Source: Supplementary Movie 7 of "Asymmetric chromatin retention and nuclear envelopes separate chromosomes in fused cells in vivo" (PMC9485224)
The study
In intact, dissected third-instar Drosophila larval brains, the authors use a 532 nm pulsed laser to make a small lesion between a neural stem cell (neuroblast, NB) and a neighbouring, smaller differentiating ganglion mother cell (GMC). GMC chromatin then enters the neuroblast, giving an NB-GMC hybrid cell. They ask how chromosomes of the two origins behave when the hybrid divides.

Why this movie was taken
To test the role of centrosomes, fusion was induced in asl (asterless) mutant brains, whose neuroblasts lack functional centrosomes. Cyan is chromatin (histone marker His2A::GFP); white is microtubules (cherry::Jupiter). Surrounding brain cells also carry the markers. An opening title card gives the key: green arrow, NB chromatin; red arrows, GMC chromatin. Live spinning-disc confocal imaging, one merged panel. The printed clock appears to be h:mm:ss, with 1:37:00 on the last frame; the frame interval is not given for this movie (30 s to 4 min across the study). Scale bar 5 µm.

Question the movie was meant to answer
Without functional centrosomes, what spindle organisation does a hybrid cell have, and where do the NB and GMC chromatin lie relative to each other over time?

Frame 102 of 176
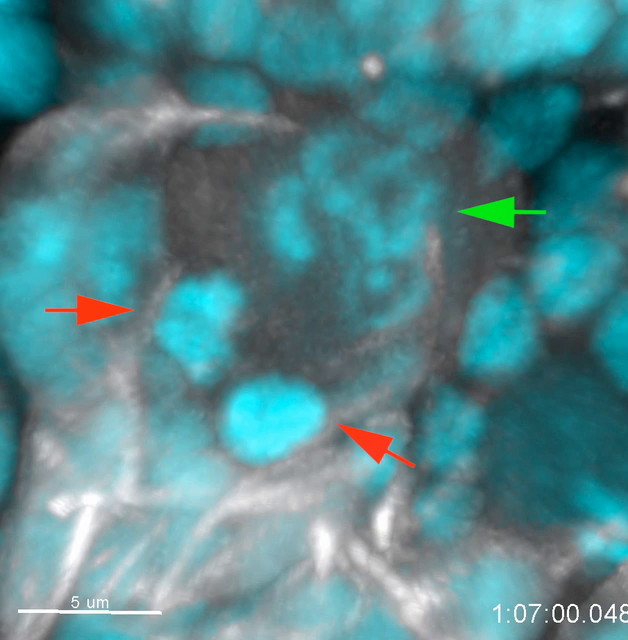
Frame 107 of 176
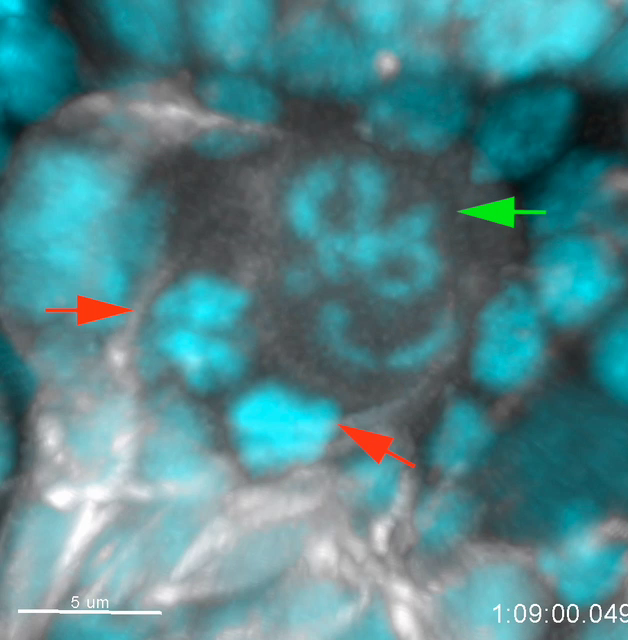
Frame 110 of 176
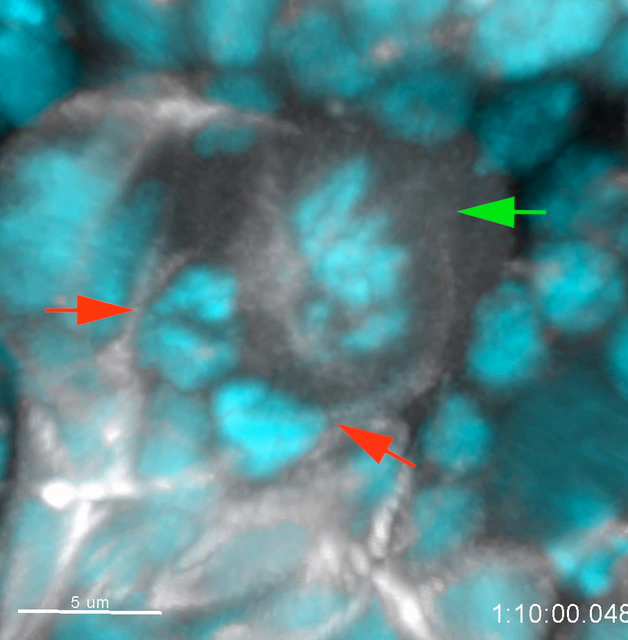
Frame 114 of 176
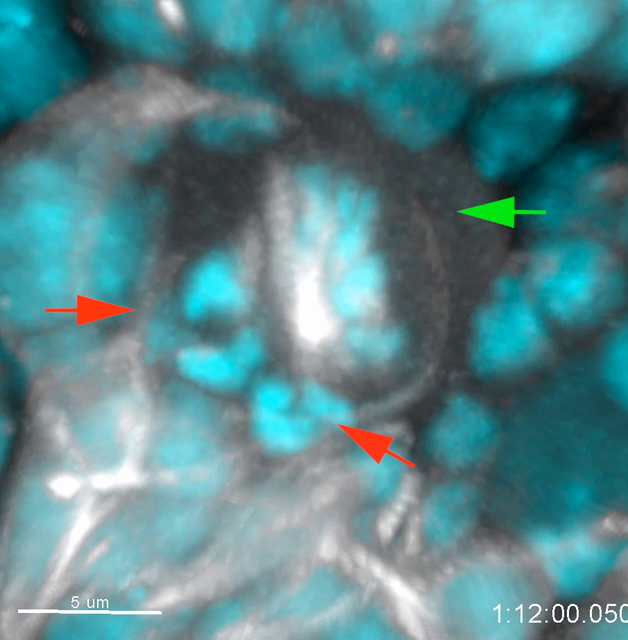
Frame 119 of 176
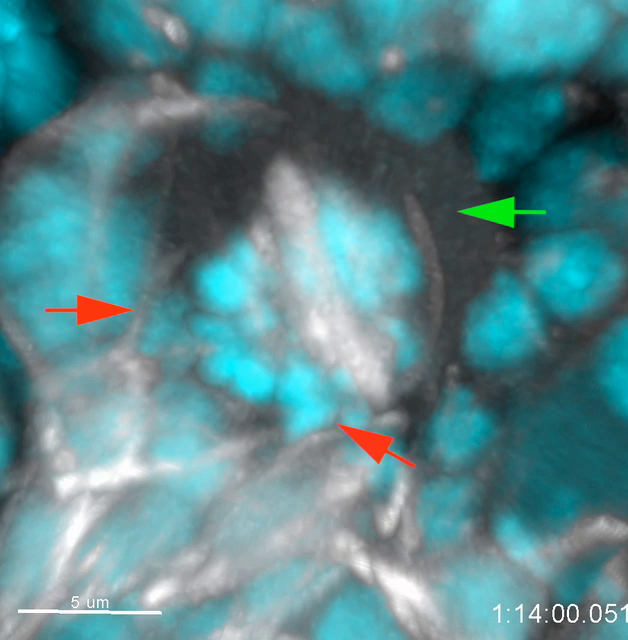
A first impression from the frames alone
A nucleus-shaped boundary outlasts nuclear permeabilisation and lies between the genomes. Seen: by 1:09 cherry::Jupiter is no longer excluded from the neuroblast nuclear space, yet a faint curved rim with the old nuclear outline stays around the side and base of the neuroblast chromosomes at 1:10-1:12. It passes between them and the lower GMC mass. A clear gap also separates the left GMC mass, which still looks like its own rounded package. Known: Drosophila mitosis is semi-closed, and envelope and ER membranes can surround the spindle after the nucleus becomes permeable. Inference: persistent membrane around each genome, rather than asters, could keep them apart at first, and losing it could let them converge at 1:14-1:19. My notes read the rim only as a leftover interphase bundle, which remains possible.

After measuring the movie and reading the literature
Persistent rim is mostly a squashed neighbouring cell
In the single fused cell examined, the curved line that seems to hold the two sets of chromosomes apart is most likely a flattened neighbouring cell that stays throughout division; a thin nucleus-shaped outline does lie between them at one time point, but it may simply be the nucleus just before it becomes leaky.

The test this idea needs, a membrane or lamin marker in an asl hybrid, does not exist here: there is one cell, one movie and one microtubule marker. When a fly neural stem cell divides its nuclear envelope becomes leaky but does not vanish. The first reader saw a nucleus-shaped rim after leakage and proposed that membrane, rather than asters, first keeps neuroblast and GMC chromosomes apart.

The pixels show two lines. One is a thin arc along the lower left and base of the old nucleus. It lies inside the GMC chromatin edge, so it is between the genomes, but stands out at 1 of 6 time points (1:09) and barely above what the same measurement finds in plain nucleoplasm (10.0 against at most 9.3). Nor is leakage clear by then: the inside/outside Jupiter ratio is 0.79-0.89 at 1:09, close to 0.78-0.81 at 1:05, and exceeds 1 only at 1:10, when the arc has dropped to 2.1. So it may be ordinary envelope just before breakdown; Fig. 3h, apparently this cell, shows a perinuclear ring at -0:04.

The other line is a thick crescent on the right and lower right, present at 6 of 6 time points. It is already a bright bundle at 1:03, keeps its place to 1:22 and can be followed to 1:37, after cytokinesis. The chromosomes converge at 1:14-1:19 while it is still there, so its loss cannot be what lets them meet. At 1:11 its base crosses the image of the lower GMC mass rather than passing between the genomes. Early on it encloses a pale nucleus in a wedge squeezed thin as the hybrid rounds up; a pale nucleus lies beside it again after division. Fig. 3h shows no crescent at 0:05 and 0:19, suggesting a different plane or projection. I infer a flattened neighbouring cell, about 80%. Against this, cytoplasm is seen on both sides of the line, and the pale nucleus was not tracked throughout. Neither of 2 unfused controls has a lasting rim; unfused wild type does show flattened neighbours.

The wider idea is already the paper's: Fig. 6b and Movie 14 show two lamin envelopes in wild-type hybrids, argued to be a barrier until metaphase, and PMC8491657 established the leaky but persistent boundary in unfused neuroblasts. Whether it holds in asl hybrids remains untested in the material I read; a z-stack with lamin and plasma-membrane markers would settle it.

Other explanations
1. Nuclear envelope/ER forms the whole rim after leakage (about 7%). For: nuclear outline; semi-closed mitosis is established. Against: crescent is a thick bundle before leakage, persists through division, crosses the GMC image at 1:11, and is not visible in Fig. 3h at 0:05 and 0:19.
2. Leftover interphase microtubule bundle in the hybrid's own cytoplasm (about 13%). For: Jupiter-positive, cytoplasm on both sides, a short line in Fig. 3h at 0:00. Against: early edges enclose a pale nucleus; in the 1 unfused asl cell viewed, cortical bundles are lost at mitosis.
3. Envelopes separate the genomes although the crescent is not the envelope: argued by the authors from wild-type lamin images. Untested here. Mere distance before spindle capture explains the early gap equally well.
4. Noise or display: excluded for the crescent (many time points); not fully excluded for the thin arc (10.0 against a null maximum of 9.3).

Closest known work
Nearest opened: PMC9485224 (source paper): envelopes of each origin separate the genomes until about metaphase, in wild-type hybrids with lamin; asl hybrids were not so tested in the parts I read.
PMC8491657 (opened, passages; Asymmetric nuclear division in neural stem cells, 2021): unfused neuroblasts keep a lamin-supported membrane round the spindle while the diffusion barrier is lost at prometaphase; no fusion.
PMC7544505, PMC8956289 (abstracts only): lamina disassembly and merging of parental genomes in C. elegans zygotes.
PMC5004606 (abstract only): lamin on the spindle envelope in Drosophila male meiosis.
PMC10635556 (abstract only): cortex glia encase neuroblast lineages.
Left as new: nothing established; only the open question whether envelope separates genomes in asl hybrids.

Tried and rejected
Against my own reading: my first draft said exclusion was essentially gone by 1:08-1:09; the a check ratios do not support that and it is withdrawn. Automatic cell-mask centring in Movie 6 failed and was redone with hand-set centres; ridges there at frames 40-44 were 1.2-6.0 with no continuous arc, but up to 20.3 at frame 47, read as spindle edges. The fixed-box pale-nucleus count is not used after frame 119, when hybrid chromosomes enter the box. The column-wise crescent trace jumps between edges at several heights. At the base the arc search gave radius 78 at 1:10 and 80 at 1:14 with weak excess (3.5, 4.3), so base tracking is unreliable at those times. A search for the organelle-exclusion spindle envelope paper did not return it.

